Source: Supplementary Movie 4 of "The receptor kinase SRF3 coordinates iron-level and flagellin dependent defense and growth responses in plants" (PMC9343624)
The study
The authors study SRF3, a leucine-rich repeat receptor kinase, in Arabidopsis thaliana seedlings, and test what it does in roots when external iron is low or when a bacterial flagellin peptide is given.

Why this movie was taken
It follows the SRF3 transcriptional reporter. The seedlings express pSRF3::mCITRINE-NLS-mCITRINE: the SRF3 promoter drives a fluorescent protein sent to the nucleus, so nuclear brightness (white on grey) reports promoter activity. Five-day-old seedlings grown on sufficient iron were moved to a chamber with iron-sufficient medium (left, +Fe) or iron-free medium (right, -Fe); transfer took about 45-60 s. One root per side, tip towards the bottom. Spinning disc confocal z-stacks; each view is stitched from tiles, so seams and offsets between tiles come from the imaging. One frame every 10 min; the printed clock runs from 0 to 230 min. No scale bar.

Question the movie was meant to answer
Where along the root is the reporter seen, and does its fluorescence change over about 4 h in either iron condition?

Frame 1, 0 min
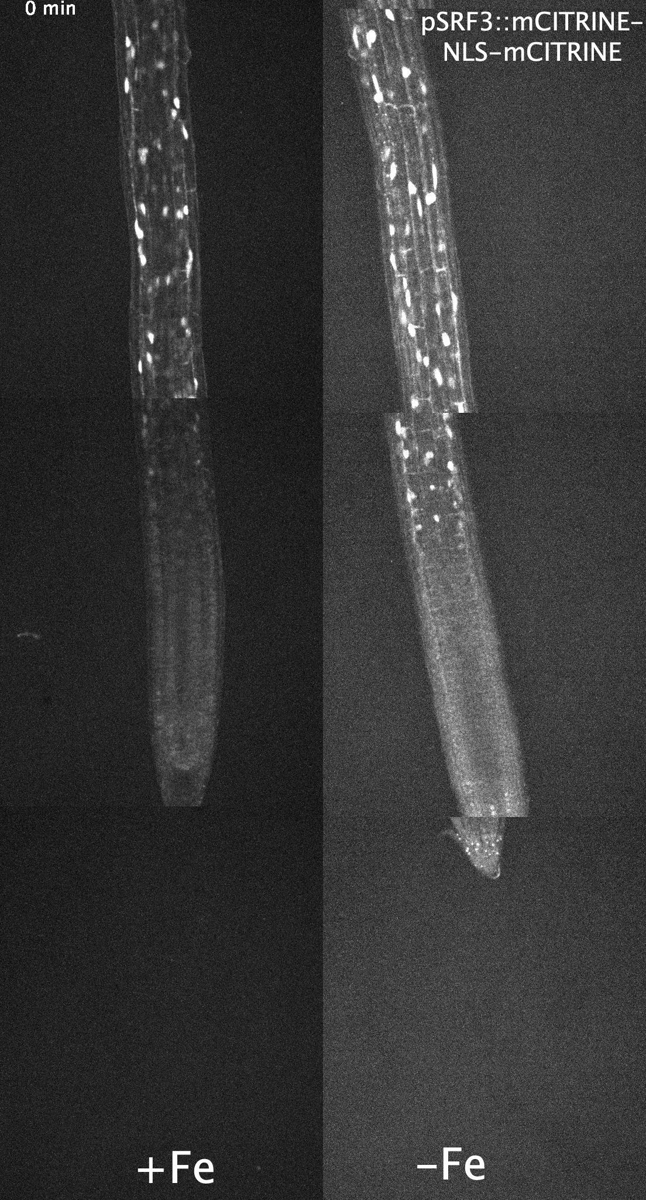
Each root is a developmental sequence: cells divide in the meristem behind the cap, then elongate, then differentiate farther from the tip, so position along the root roughly gives cell age. SRF3 is a receptor kinase, but this reporter shows only where its promoter is active; nuclear mCITRINE says nothing about the abundance or location of the receptor itself. The experiment asks whether removing external iron changes that transcription within about 4 h. Because mCITRINE must be transcribed, translated and matured, and then persists, a rise would lag promoter activation and a shutdown could be hidden.

At the start, the promoter is already active in older cells. Bright nuclei, many of them elongated, fill the shootward part of both roots, while most of the meristem shows only diffuse weak signal, suggesting that expression increases as cells leave division; separate work describes the same gradient for the SRF3 promoter (PMC13666039). In the +Fe root a slightly brighter cup lies around the stem-cell niche, just above the cap; it could be weak reporter or autofluorescence. Small bright spots in the −Fe root cap could be nuclei or autofluorescence. In the −Fe root, strong nuclei extend closer to the tip, but transfer took under a minute, too short to build up new reporter. This difference is probably root-to-root variation or imaging, since the background is also brighter there and the +Fe signal drops abruptly at a tile seam. Each root is therefore best compared with its own starting state.

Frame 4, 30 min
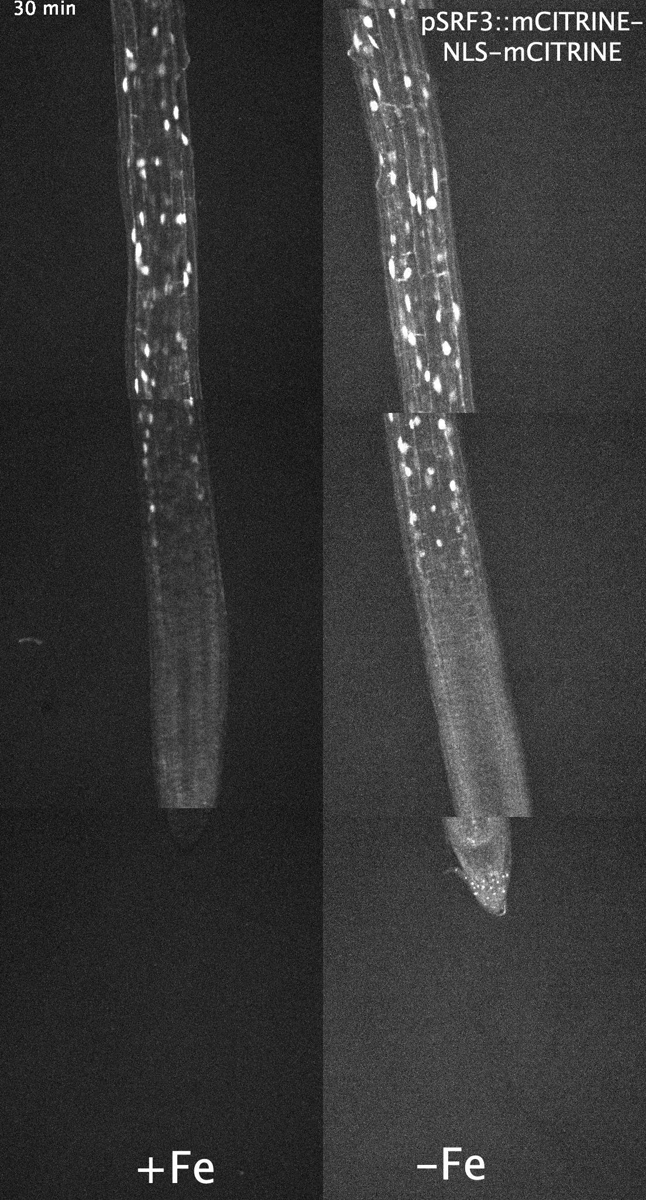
Both roots keep growing, and so far only the +Fe root shows a clear change in the reporter. The two tips advance by similar amounts while nuclei in the oldest cells barely move, so the extension comes from expanding cells nearer the tip. Thirty minutes without external iron has therefore not visibly stopped growth, perhaps because stored iron buffers the cells.

In the +Fe root, a file of nuclei along one flank, just shootward of the meristem, brightens step by step and becomes visible closer to the tip. These cells are probably accumulating mCITRINE as they leave division, which would mean the promoter is active there. Transfer or handling could also contribute, as could a small focus shift, since the change is strongest on one side.

In the −Fe root, nuclei at the same stage were already bright and mostly stay so, spreading apart as their cells lengthen. That neither shows nor excludes falling transcription, because existing mCITRINE persists. The small cap spots travel with the tip, so they belong to the cap.

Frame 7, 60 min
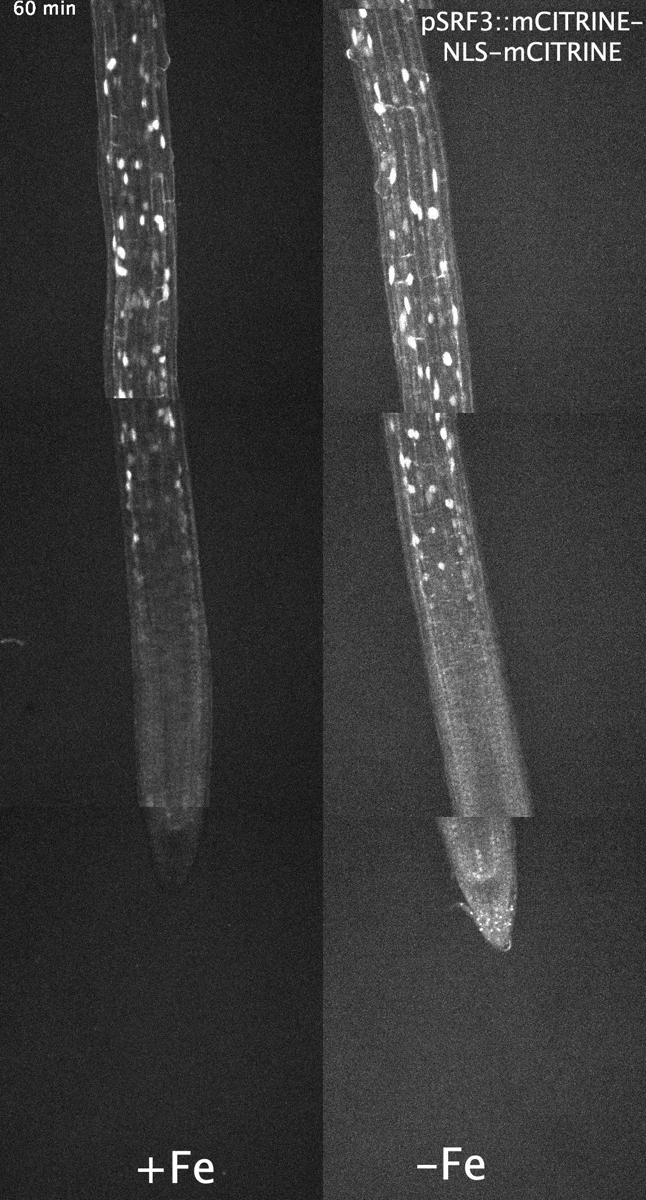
Both roots are still elongating, their tips advancing by about the same distance, so an hour without external iron has not visibly slowed growth. Epidermal bulges in the oldest part of each root are probably emerging root hairs, which places the brightest nuclei in cells entering differentiation.

In the +Fe root, nuclei just shootward of the meristem keep brightening, now more clearly along both flanks. That makes a one-sided focus shift less likely and favours mCITRINE accumulating as cells begin to expand. The root's apparent sideways drift is only a shift of the view, since a stationary speck beside it moves by the same amount. These nuclei travel tipward nearly as fast as the tip, as expected if most elongation occurs behind them.

In the −Fe root, older nuclei remain bright overall. The youngest bright nuclei fall slightly behind the tip, with no obvious new ones appearing below them. Weaker promoter activation in newly expanding cells could explain this, but the lag is small and may simply reflect local growth. Persistent mCITRINE still hides any shutdown in older cells.

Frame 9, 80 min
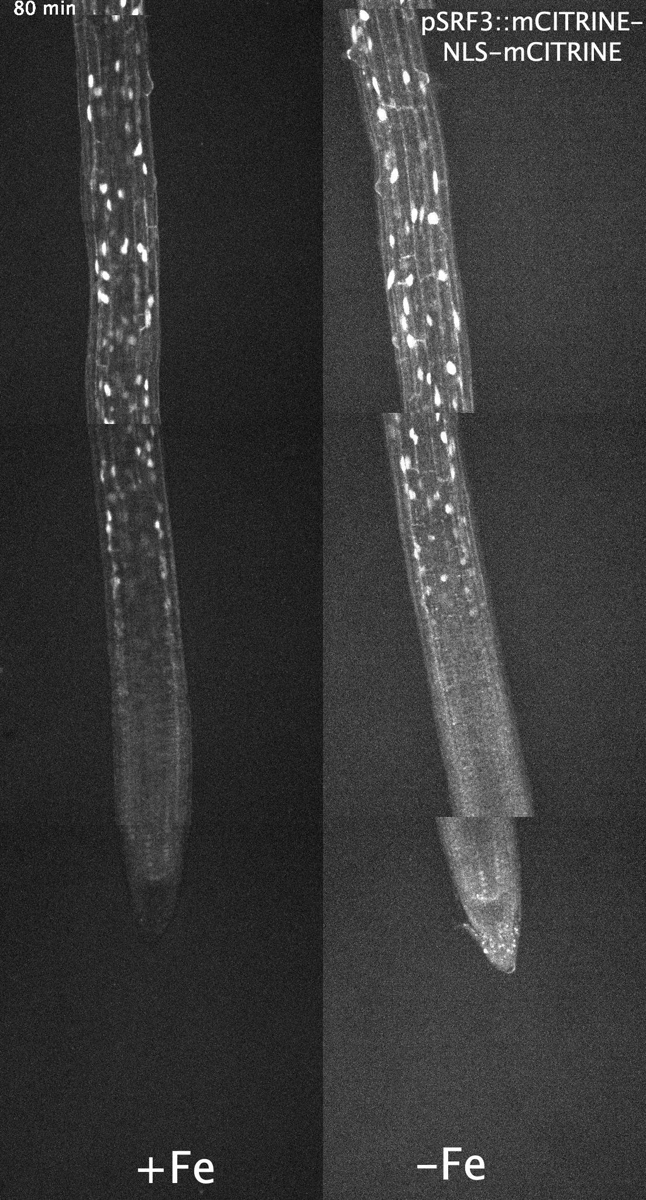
Cells just shootward of the meristem are still extending both roots and, at least with iron, still accumulating mCITRINE as they leave division. In the +Fe root, nuclei along both flanks become more distinct, and faint ones now show closer to the meristem. Each nucleus already bright covers only about two thirds of the tip's true advance, because cells below it are expanding too. The lower limit of strong signal nevertheless moves tipward faster than the tip, so the pattern advances mainly by younger cells becoming positive. The meristem also looks slightly brighter, but the image tiles were repositioned here, so I would not read that as promoter activation.

In the −Fe root, established nuclei stay bright, and a few faint ones become clearer along one flank below them. This weakens the earlier suggestion that newly expanding cells were failing to activate the promoter.

The +Fe tip appears to move farther, but more than half of that is a shift of the view, shared by mature nuclei and a stationary speck. Measured against those, the two roots elongate by about the same amount.

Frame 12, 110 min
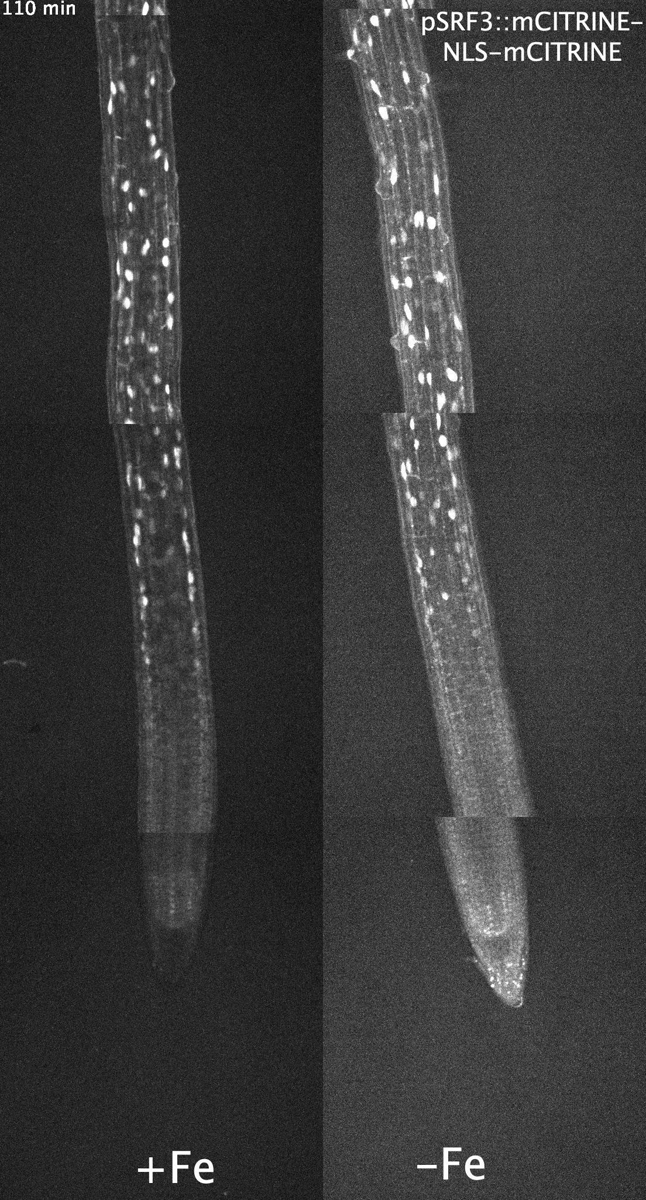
With iron, cells leaving the meristem continue to load mCITRINE into their nuclei, so the SRF3 promoter is probably still active as elongation begins. Nuclei along both flanks of the +Fe root brighten together, and previously faint ones closer to the tip are now distinct. This signal front advances farther than the tip, although individual bright nuclei cover only about half the tip's distance; the front moves because younger cells join it.

In the −Fe root, the youngest bright nuclei also advance about half as far as the tip, so that lag is what expansion of the cells below them produces in either root. The difference is in replacement: few new nuclei brighten below them. That partly revives the idea of weaker promoter activation in newly expanding cells, although this root began with an older-looking cohort there, and established nuclei show no clear overall loss.

The +Fe tip advances about 1.5 times as far, this time without a lasting lengthwise shift of mature nuclei, so the faster elongation is probably real in this root. One root per condition prevents attributing it to iron. In the −Fe root, an epidermal bulge protrudes further, strengthening its identification as a root hair and showing that differentiation continues.

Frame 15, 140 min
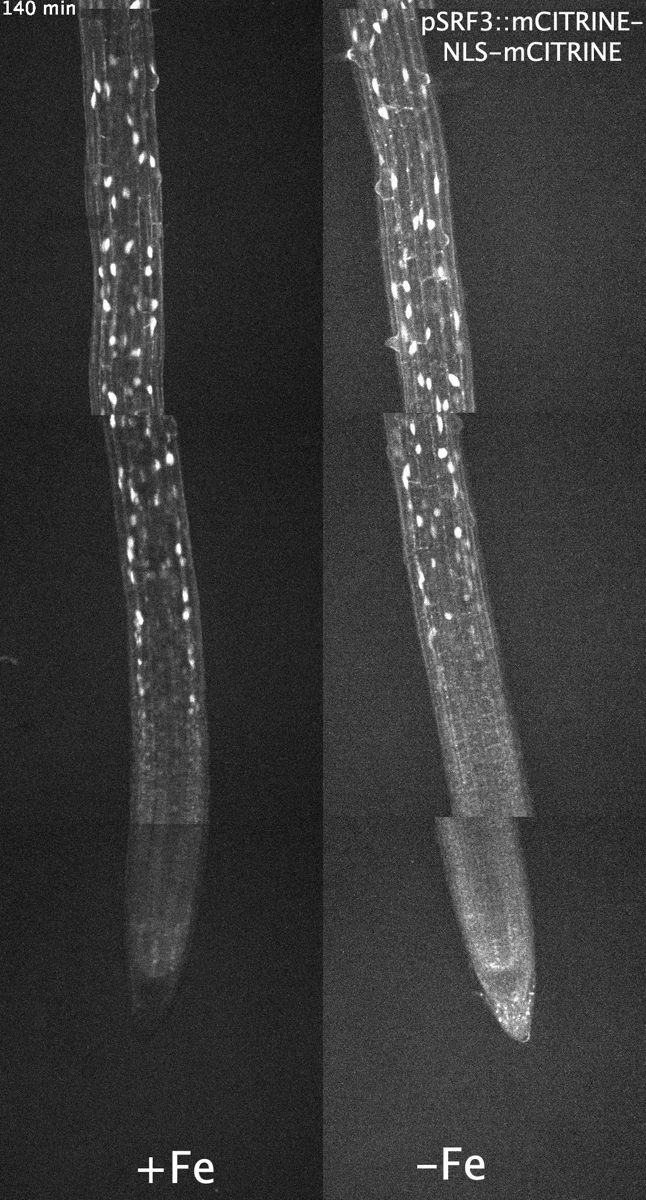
With iron, cells leaving the meristem are still feeding new members into the mCITRINE-positive population. Along both flanks of the +Fe root, faint nuclei become distinct closer to the meristem, and this front moves tipward about as far as the tip. The steady pace favours SRF3 promoter activity switching on as each cohort begins to elongate over a one-off transfer response.

In the −Fe root, the youngest bright nuclei again advance only about half to two-thirds as far as the tip. Bright +Fe nuclei at the same stage lag similarly, so this is ordinary displacement through the elongation zone. What differs is that the −Fe root gains few clear additions below them, which fits weaker activation in newly expanding cells, or slower replenishment behind a cohort bright from the start. Some older nuclei, including a neighbouring pair near the root hairs, look smaller and dimmer, but others stay bright, so rotation or movement in depth could explain this.

Both roots elongate steadily; the +Fe tip advances roughly 1.5 times as far, which is suggestive only in single roots. A −Fe root hair bulge grows more pointed, so epidermal differentiation continues.

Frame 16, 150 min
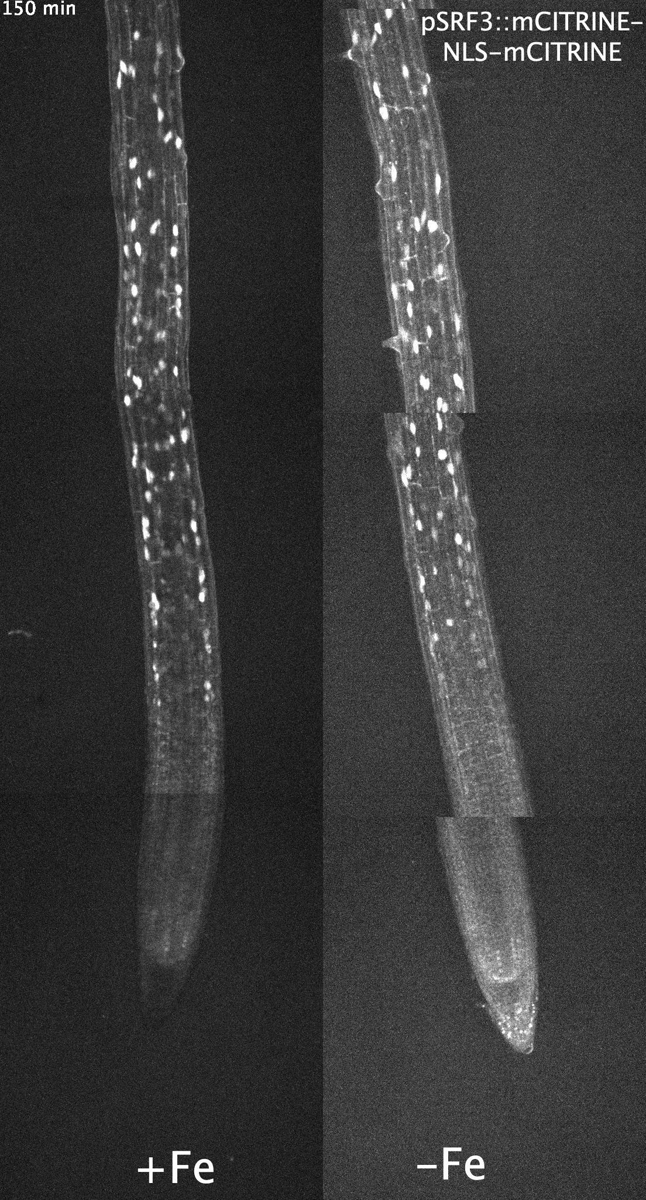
Cells behind both meristems are still lengthening, and the apparent shootward retreat of the +Fe tip is not reversed growth. Mature nuclei in that root and a stationary speck beside it shift shootward together, farther than the tip, so the view moved. Against the speck, the +Fe tip advances slightly farther than the −Fe tip, and the youngest mCITRINE-positive cells still move tipward.

The promoter pattern is otherwise stable. Nuclei along both +Fe flanks keep their signal, with no clear new cohort in these 10 min. In the −Fe root, the tip advances while mature nuclei stay in place, and the youngest bright nuclei again lag behind it.

Two older −Fe nuclei below the pointed hair bulge now meet or overlap without obvious dimming, probably because nuclei move within their cells or lie at different depths. Such movement supports caution about reading changes in individual nuclei as promoter shutdown. The bulge itself protrudes marginally farther.

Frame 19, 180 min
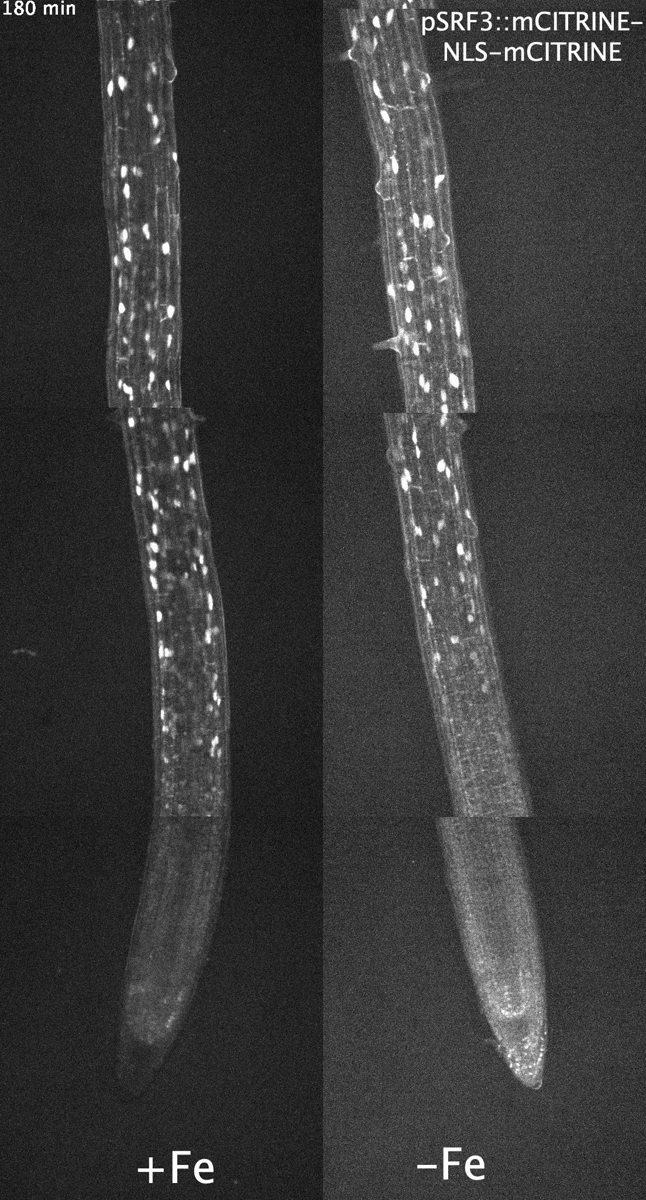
With iron, cells leaving the meristem keep joining the mCITRINE-positive population. A few faint nuclei become visible closer to the meristem, and the limit of strong signal moves most of the distance covered by the tip, consistent with continued SRF3 promoter activity as elongation begins. Already bright flank nuclei move only about half to two thirds as far, and those farther back hardly move, so recruitment carries the front. The view shifted tipward, but measured against a stationary speck the +Fe root still elongates about 1.7 times as far as the −Fe root. The +Fe tip also curves progressively to one side. Unequal elongation of the two flanks could cause this, as could contact with the medium.

In the −Fe root, mature nuclei stay in place and remain bright while the tip advances. The youngest bright nuclei move a little more than half as far, much like their +Fe counterparts, and a few faint nuclei have become visible below them. Some cells are therefore probably still activating the promoter, more sparsely than in the +Fe root. Three hours without iron has not erased the established signal, although mCITRINE persistence could hide a shutdown. The pointed epidermal bulge has lengthened into a clear root hair, so differentiation continues under iron deprivation.

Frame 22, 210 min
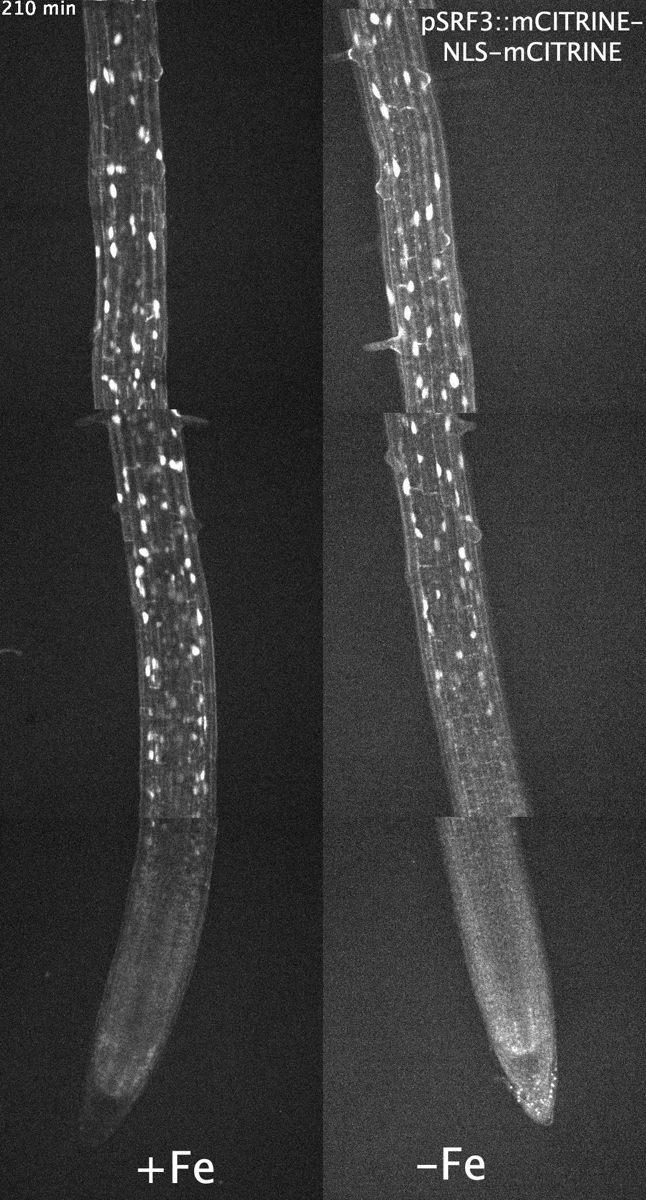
Cells behind both meristems keep elongating, and with iron the mCITRINE-positive population still extends tipward. Already bright nuclei along the +Fe flanks travel about half to two thirds of the distance covered by the tip, while fainter ones brighten below them and now appear just across the seam into the dimmer lowest tile, so the sharp lower limit of the pattern is partly an imaging boundary. More nuclei also show between the flanks, so the signal is not confined to the flank files. Mature +Fe nuclei do not shift tipward this time, so shared displacement cannot explain that tip's roughly 1.5-fold greater advance; in single roots it remains only suggestive. Its curvature also increases, favouring unequal flank growth without excluding contact with the medium.

In the −Fe root, established nuclei stay bright and the few faint ones below the youngest bright cells brighten. Promoter activation there has probably not stopped, although the cohort remains sparse, and these additions now keep the signal front moving about as far as the tip.

Root hairs lengthen on both roots: paired ones on opposite +Fe flanks, and the pointed −Fe hair, now a thin tube. Iron deprivation has therefore not blocked hair tip growth by 3.5 h.

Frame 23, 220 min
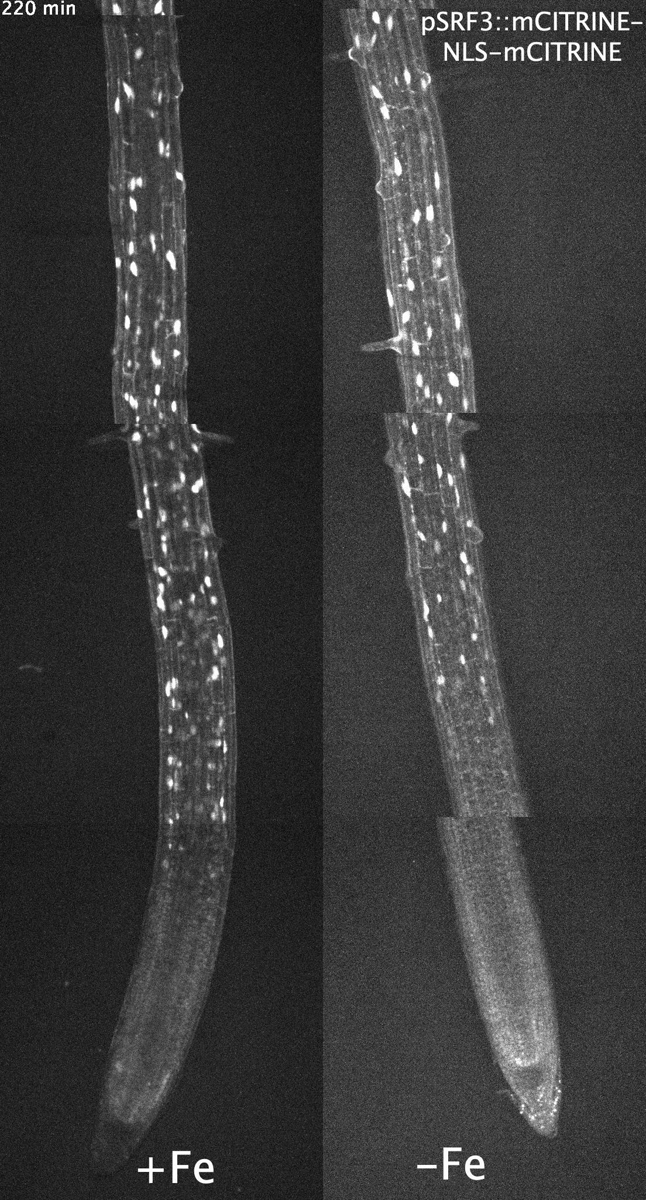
The +Fe root's large apparent movement is mostly a shift of the view: mature nuclei, the paired root hairs and a stationary speck beside the root all move together, sideways and tipward. Against the speck, its real growth over these 10 min is small, and the −Fe root, whose mature cells stay put, elongates about as much. A single 10 min interval is too noisy to overturn the larger +Fe advance seen over the previous half hour.

The shift also carries +Fe nuclei toward and across the lower seam, so the clearer faint nuclei in that tile are partly relocated in the view and cannot alone show new promoter activation. The flank cohort keeps its mCITRINE.

In the −Fe root, established nuclei stay bright, while the youngest of the long-established bright ones again move only about half as far as the tip. The fainter nuclei below them persist. Nearly four hours without iron has not removed the older signal, though persistent reporter could mask lower transcription. The +Fe hairs lengthen a little, so epidermal differentiation continues.

